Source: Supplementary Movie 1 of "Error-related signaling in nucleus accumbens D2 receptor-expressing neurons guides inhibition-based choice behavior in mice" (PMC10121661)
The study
The authors train male mice to choose between two touchscreen images, and image or optogenetically silence dopamine D1 or D2 receptor-expressing neurons of the dorsolateral nucleus accumbens. In the VD-Inhibit task a nose-poke in the reward magazine starts a trial. Touching the ever-changing random image gives condensed milk, a tone and a magazine light; touching the constant flag image gives a 5 s time-out with the house light on.

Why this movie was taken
It is an example of imaging in a freely moving D2-Cre mouse, in a correct trial. D2 neurons express the calcium sensor jGCaMP7f (brighter when calcium rises), seen through an implanted lens with a head-mounted miniature microscope. Top left: calcium image with coloured cell outlines. Top right: three coloured traces, apparently of the outlined cells; the vertical line probably marks current time. Bottom: behaviour camera, with the touchscreen's two windows apparently at right. The clock runs 15:22:49 to 15:23:20, about 31 s. No scale bar; training session not stated.

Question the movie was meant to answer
How does calcium in individual D2 neurons relate to what the mouse does during the trial?

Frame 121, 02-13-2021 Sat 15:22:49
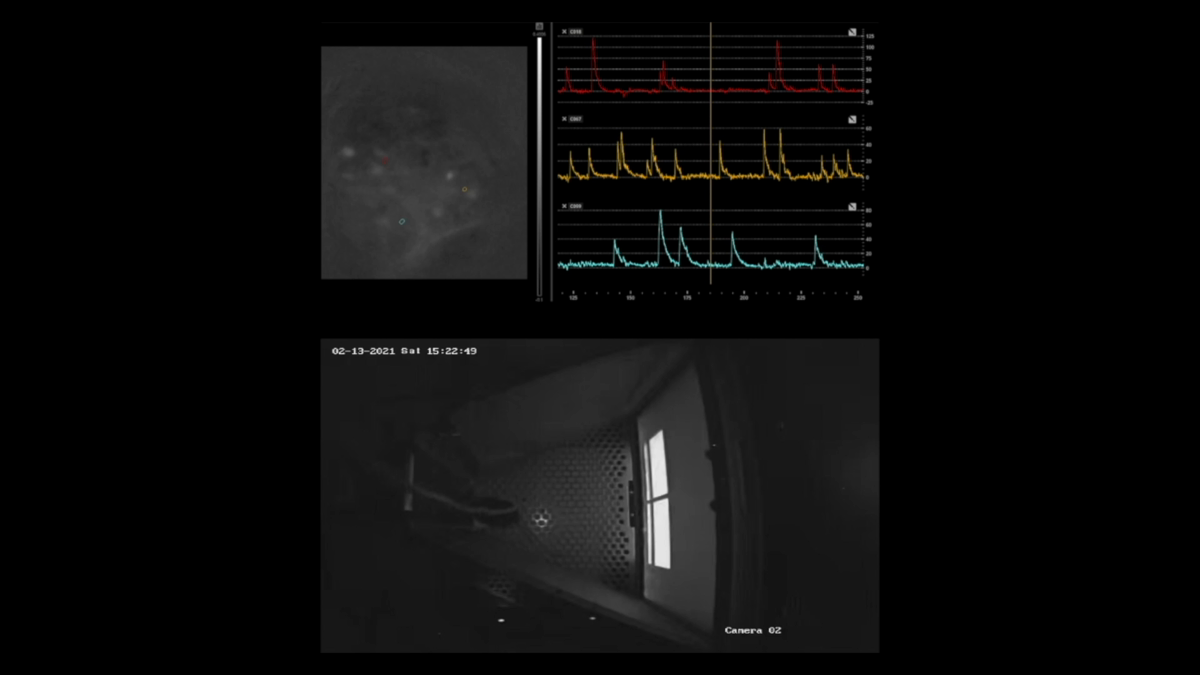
The cells being filmed are D2 receptor-expressing spiny projection neurons, the inhibitory output cells that make up most of the D2 population in the accumbens (D2-Cre may also include some cholinergic interneurons). From other work, these neurons rest at a hyperpolarised potential and fire when converging cortical, amygdalar, hippocampal or thalamic glutamate input depolarises them. Dopamine acting on Gi-coupled D2 receptors tends to lower their excitability, so a dopamine dip after a missing reward could release them. Spiking lets calcium in through voltage-gated channels and jGCaMP7f brightens; the slower fall reflects calcium clearance and sensor unbinding, so each transient probably reports a burst rather than one spike. The experiment asks whether such bursts align with trial start, choice, reward or its absence.

At this moment all three outlined neurons are quiet: their traces sit at baseline at the time line, roughly 13 to 16 units of the trace axis after their last transients. Other, unoutlined cells glow, so the population is not uniformly silent, though one still cannot separate active cells from high resting fluorescence. The traces show sparse firing, sometimes close together but mostly on separate schedules. The mouse appears as a dark shape at the end of the chamber away from the lit touchscreen, probably near the magazine; no choice is visible yet.

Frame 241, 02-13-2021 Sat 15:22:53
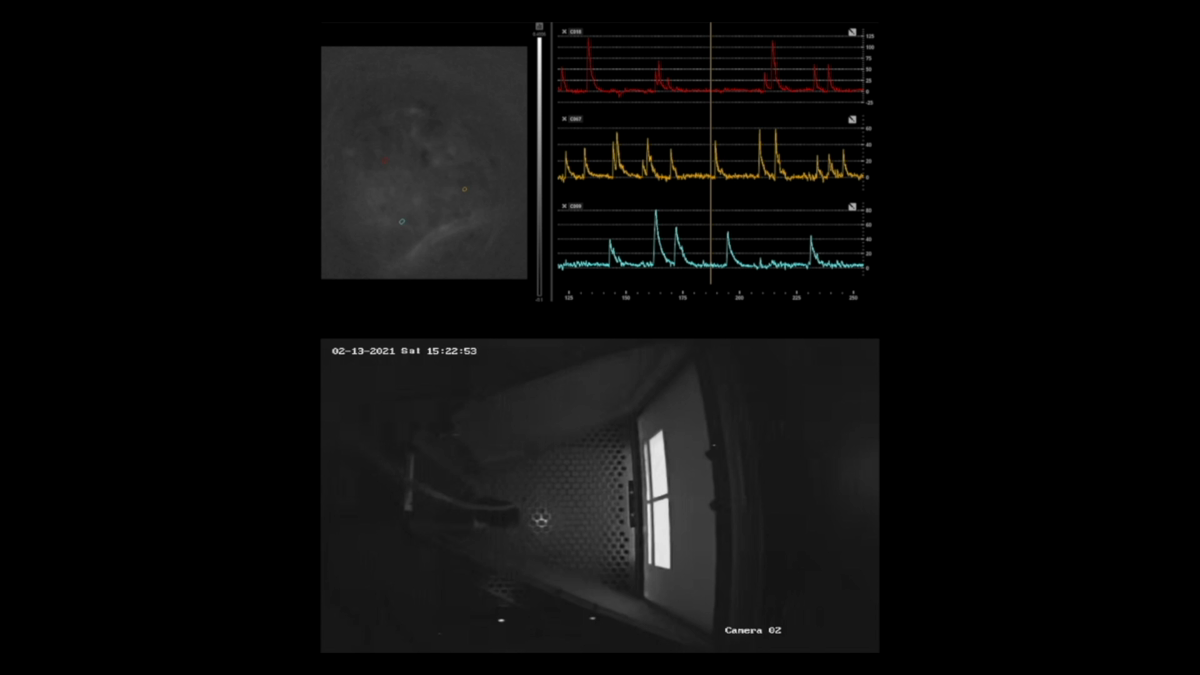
The D2 neurons that were glowing at the start have gone quiet: their fluorescence falls to half in roughly one and a half seconds and sinks smoothly toward the background, the brightest ones last. Resting fluorescence would not vanish, so they were probably at the tail of a shared burst, with calcium being cleared. The curved structure crossing the tissue stays visible, arguing against simple loss of focus.

In the last second, faint signal returns in different places, in a patch far from the fading cells and diffusely on one side. The tissue shifts slightly at the same moment, so a small head movement bringing neuropil or out-of-focus cells into view competes with a new set of neurons starting to fire. The three outlined neurons remain at baseline.

Meanwhile the mouse stays at the magazine end and touches no image, so the population's activity changes without an obvious action. The traces advance about 2 units during these 4 s of clock time, so one unit of their axis corresponds to about 2 s on the clock.

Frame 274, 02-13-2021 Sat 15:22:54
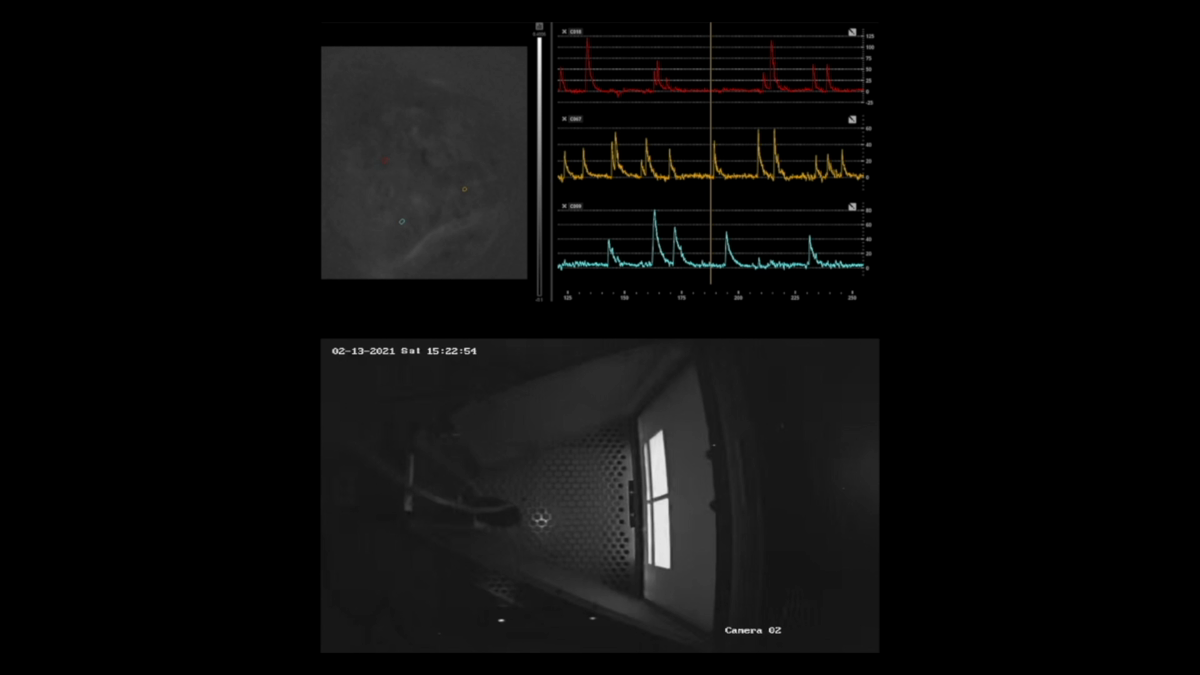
The D2 population is now close to silent. The faint signal that was returning a second ago did not grow into a strong new burst. One diffuse spot between the outlined cells lingers for under a second and then sinks into the background, and the other hazy patches also weaken. This makes recruitment of a new set of neurons less likely than I suggested. Weak firing in a few cells, out-of-focus cells or neuropil calcium would fit better.

The three outlined neurons stay at baseline, so they are probably not receiving enough convergent glutamate drive to burst. Isolated spikes could still go undetected. Low calcium alone cannot show whether dopamine is holding them down or input is simply weak.

The mouse shifts its posture slightly but remains at the magazine end, with the touchscreen windows still lit and untouched. This small movement therefore comes without a detectable burst in the three cells. The second neuron's trace shows its next transient only about 2 units ahead, so its quiet period is nearly over.

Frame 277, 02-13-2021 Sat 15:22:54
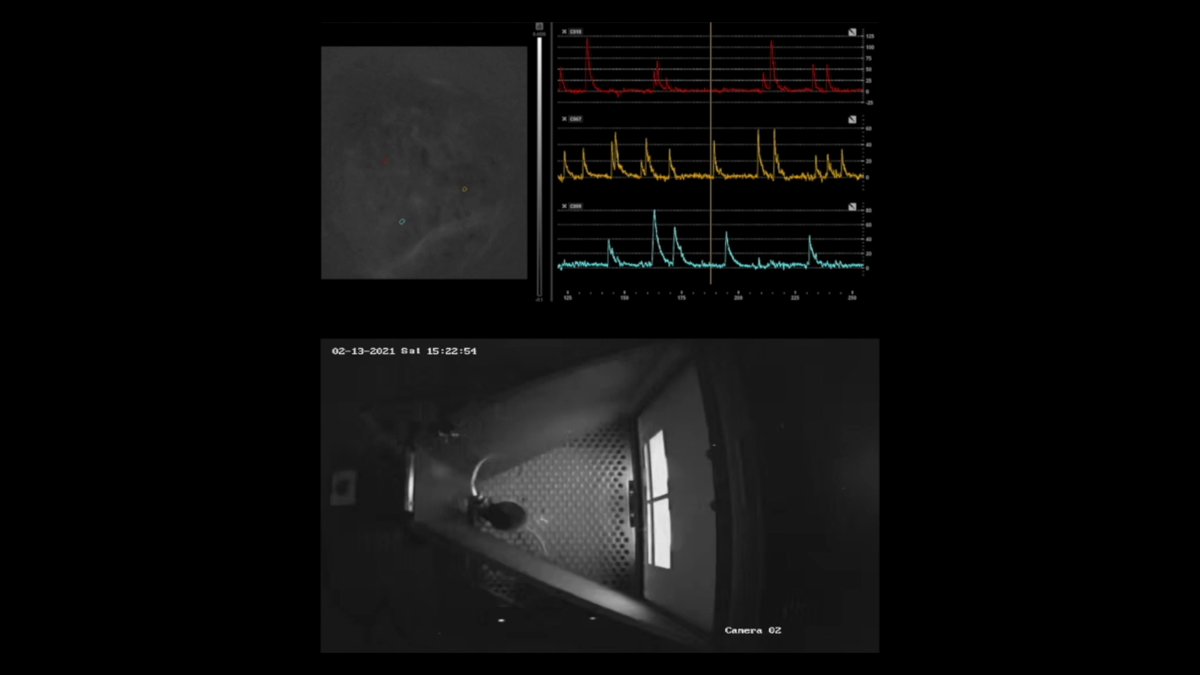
The mouse's sensory world changes abruptly while the D2 neurons stay quiet. Light floods the chamber within a single frame while the mouse stands with its head and microscope at the magazine wall and its tail toward the touchscreen. The head throws its shadow onto the magazine wall, so the light arrives from the screen side. It is therefore probably the two task images switching on, as would follow a nose-poke in the magazine, rather than the magazine's own lamp; the pictures cannot be read because the windows are overexposed. A reward signal is unlikely, since no image touch has been seen.

The three outlined neurons remain at baseline and no new cells brighten. That does not show they ignore the images: synaptic drive, spiking and the jGCaMP7f rise take longer than the instant seen here. The second neuron's next transient lies just ahead of the time line, so it could follow the images, but one coincidence would not establish a response.

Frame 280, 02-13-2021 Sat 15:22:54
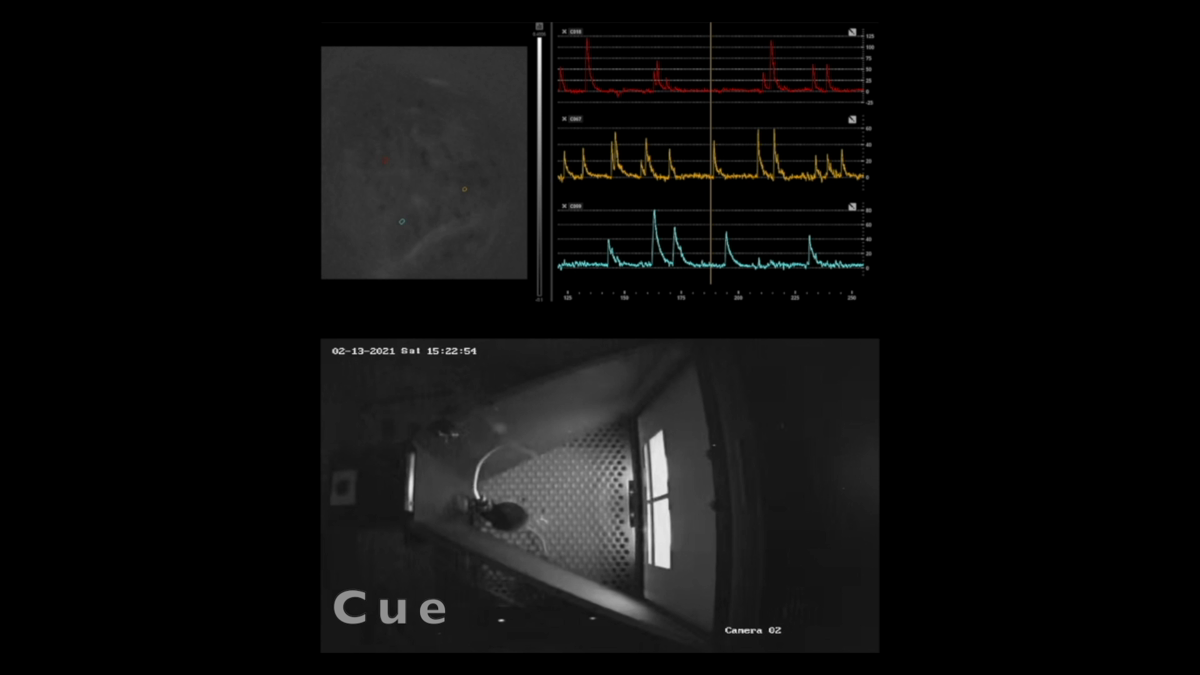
The mouse is now in the cue phase of the trial, and the D2 neurons have not yet answered with a detectable burst. The authors' "Cue" label appears just after the chamber lights up, which supports reading the light as the images coming on to start the trial. The mouse keeps its head at the magazine end, only its tether shifting, so it has its back to the images and has not begun to approach the screen. It may know they are on only from the light they throw on the wall, or from having just started the trial itself.

All three outlined neurons remain at baseline and no other cell brightens. Only a fraction of a second has passed, so this silence cannot rule out a cue response. The second neuron's transient begins almost at the time line, making it the first candidate, but this cell also fires repeatedly at other times, so a chance coincidence is plausible.

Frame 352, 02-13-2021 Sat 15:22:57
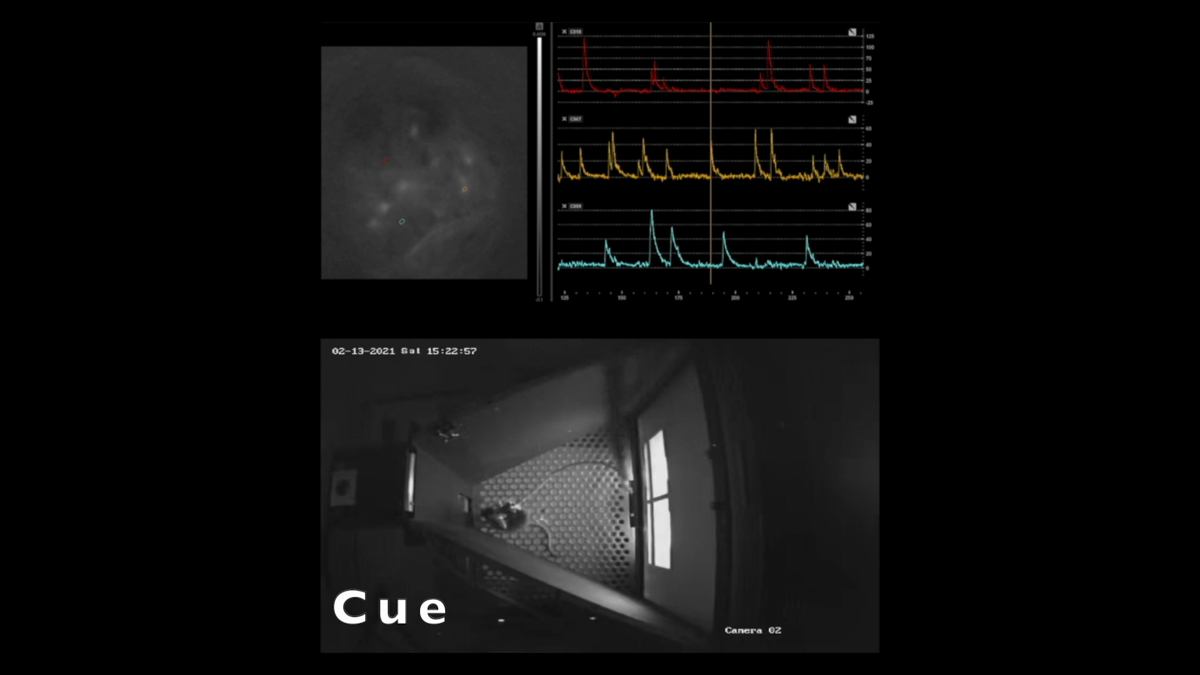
A group of D2 neurons bursts together about two seconds after the images come on, while the mouse pauses just outside the magazine. Its head stays at the magazine for about a second after the cue, then withdraws a little, exposing the opening, and turns slightly aside before becoming almost still. A faint diffuse glow appears during this pause, and by 15:22:57 about ten separate cells brighten nearly together, within a few tenths of a second. The second outlined neuron joins them, its transient now at the time line; the first and third stay at baseline, so only a subset is recruited.

Probably convergent glutamate input, carrying cue, orienting or choice-preparation signals, pushes these cells to fire together. The burst trails the image onset by about 2.3 s and the withdrawal by more than a second, and it starts when the head is moving least, so it does not look like a direct response to either the light or the movement. A delayed cue effect or preparation of the coming turn remains possible. Because the head is quiet and the curved structure holds its place, image motion is a poor explanation. No image has been touched, so reward cannot explain it.

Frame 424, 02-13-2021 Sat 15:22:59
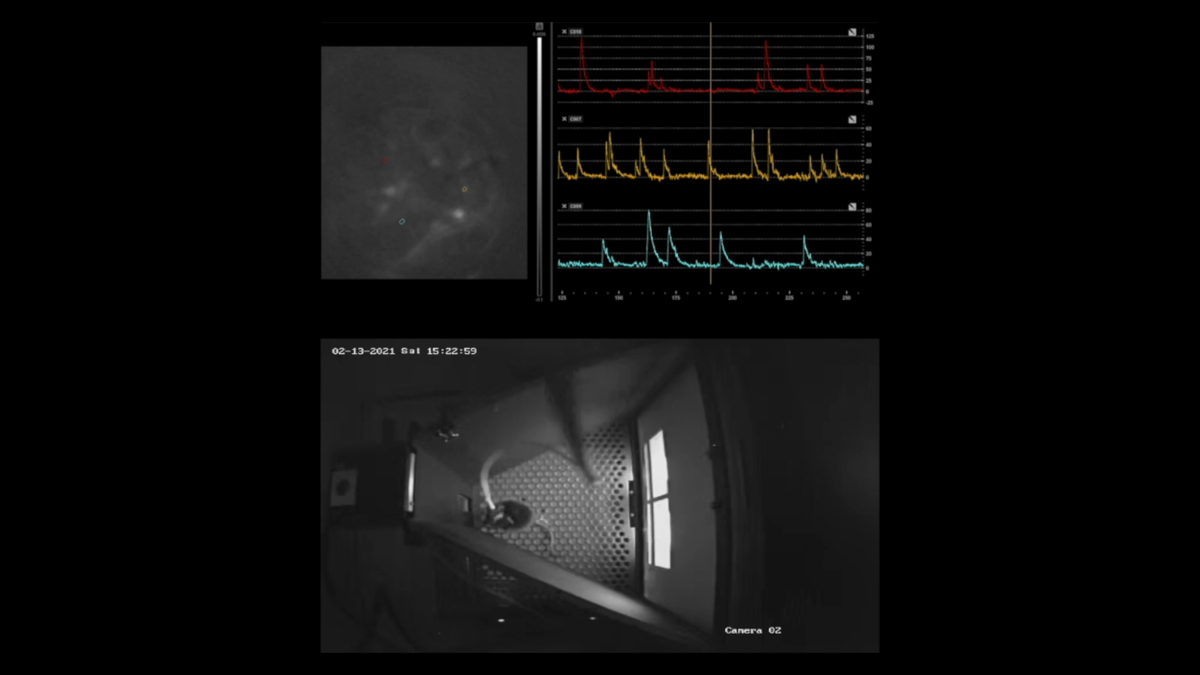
The D2 burst peaks and then dissolves, and two other cells take over as the mouse begins to move again. The group brightens a little further within half a second, most strongly around the second outlined neuron, then most of it fades over about a second. That neuron's trace falls back toward baseline, as expected once spiking stops and calcium is cleared. Around 15:22:58–59, as the head swings back toward the magazine, a cell beside the curved structure starts to brighten, and a second, nearer the middle of the field, follows about a third of a second later. Both keep rising while the earlier group dims, so successive subsets probably receive their own glutamate drive. The first and third neurons stay at baseline. The head moves here, so a small shift in focus could contribute to the weaker changes.

The mouse swings its tether round, probably by moving its head, but its head remains at the magazine end and its tail toward the screen. It has not begun an approach. The cue label has gone and no image has been touched, so this sequence precedes choice and reward.

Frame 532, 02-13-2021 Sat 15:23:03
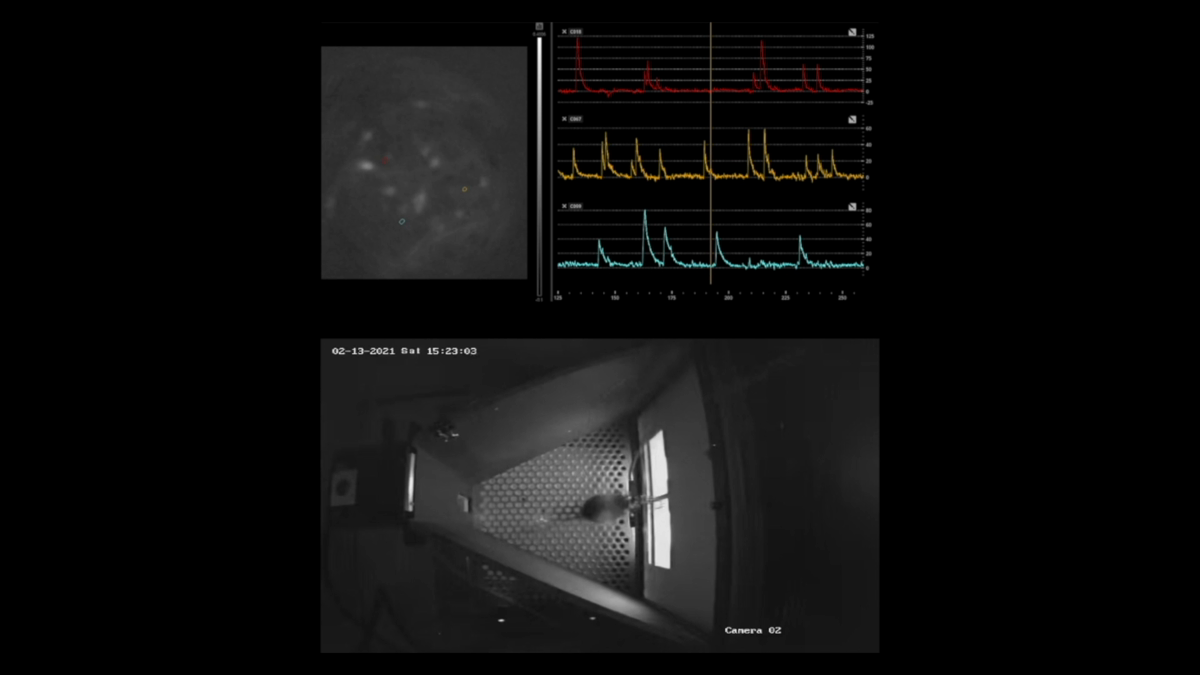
A new and wider set of D2 neurons becomes active as the mouse commits to the screen. The mouse turns fully away from the magazine by 15:23:00, pauses with its head pointing toward the screen for about two seconds, then runs to it by 15:23:03. The cell beside the curved structure peaks during the turn and the central cell about a second later; both then decline slowly through the pause. One cell far to the other side, beyond the first outlined neuron, flashes during the turn and bursts again, more strongly, around the start of the run, so the same neuron can be recruited at two steps. Scattered cells begin to glow during the pause, around 15:23:01, and more join before and during the run. Recruitment therefore starts before the run, so locomotion alone cannot explain it; input related to viewing the images or preparing a choice is a plausible guess.

The three outlined neurons stay at baseline or near it, the second finishing its decay, so the approach engages other cells. The curved structure has dimmed, making it a weaker focus reference, though a focus shift alone would not readily produce this staggered brightening. The mouse's head reaches the screen, but I cannot tell which image it will touch, and no outcome is visible.

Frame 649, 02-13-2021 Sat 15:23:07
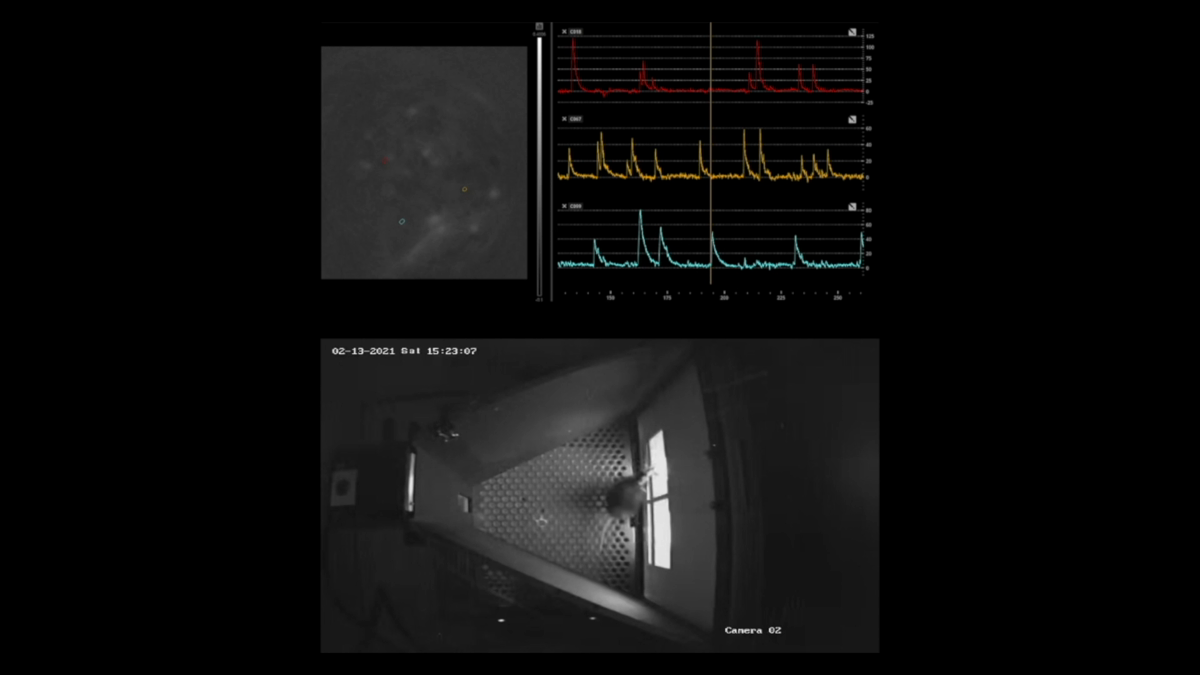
The D2 population recruits another subset as the mouse moves between the two images. The cells recruited during the approach dim over one to two seconds after its arrival and leave a fainter remnant, as expected if their firing has stopped and calcium is being cleared, so their drive does not persist just because it is at the screen. The mouse moves its head to one window by 15:23:04–05, then swings away along the screen and reaches the other window by 15:23:07. Just as it swings away, at 15:23:05, several separate cells near the curved structure light up almost simultaneously, within about a tenth of a second, and then dim only partly.

This looks like inspecting one option and leaving it, so the new subset may carry input for rejecting that image or redirecting toward the other. Turning alone could also explain it. The curved structure also changes sharpness here, so a small focus shift or neuropil signal may contribute, but it would not readily create discrete bright cells. The chamber is still lit by the screen and no outcome is visible, so no touch has apparently been registered. The first two outlined neurons are quiet; the third's transient begins essentially at the time line, making it a candidate for choice-related firing.

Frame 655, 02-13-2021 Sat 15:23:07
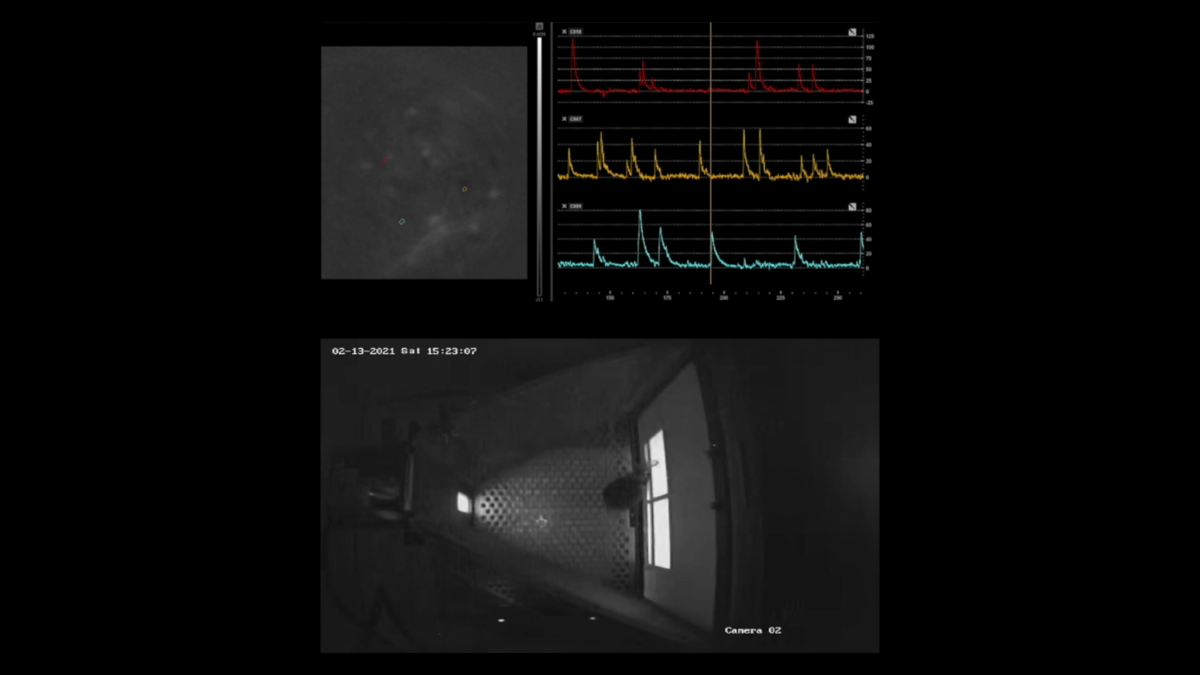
The mouse's choice is apparently registered as correct. While its head is at the second window, the light that had filled the chamber since the cue goes out, as expected if a touch removes the images, and the magazine light comes on at the far end, the signal the task pairs with tone and milk. The lit magazine argues against an error, which would bring on the house light. The windows look bright throughout because they are overexposed, so they do not report whether an image is present.

The D2 cells near the curved structure were already glowing before this signal and now fade slightly, so their activity belongs to the approach or choice rather than the outcome. No new burst appears, but spiking and the jGCaMP7f rise need longer than this fraction of a second. All three outlined neurons are still at baseline. The third neuron's transient begins almost at the time line, so choice, touch and reward cue cannot yet be separated as its cause.

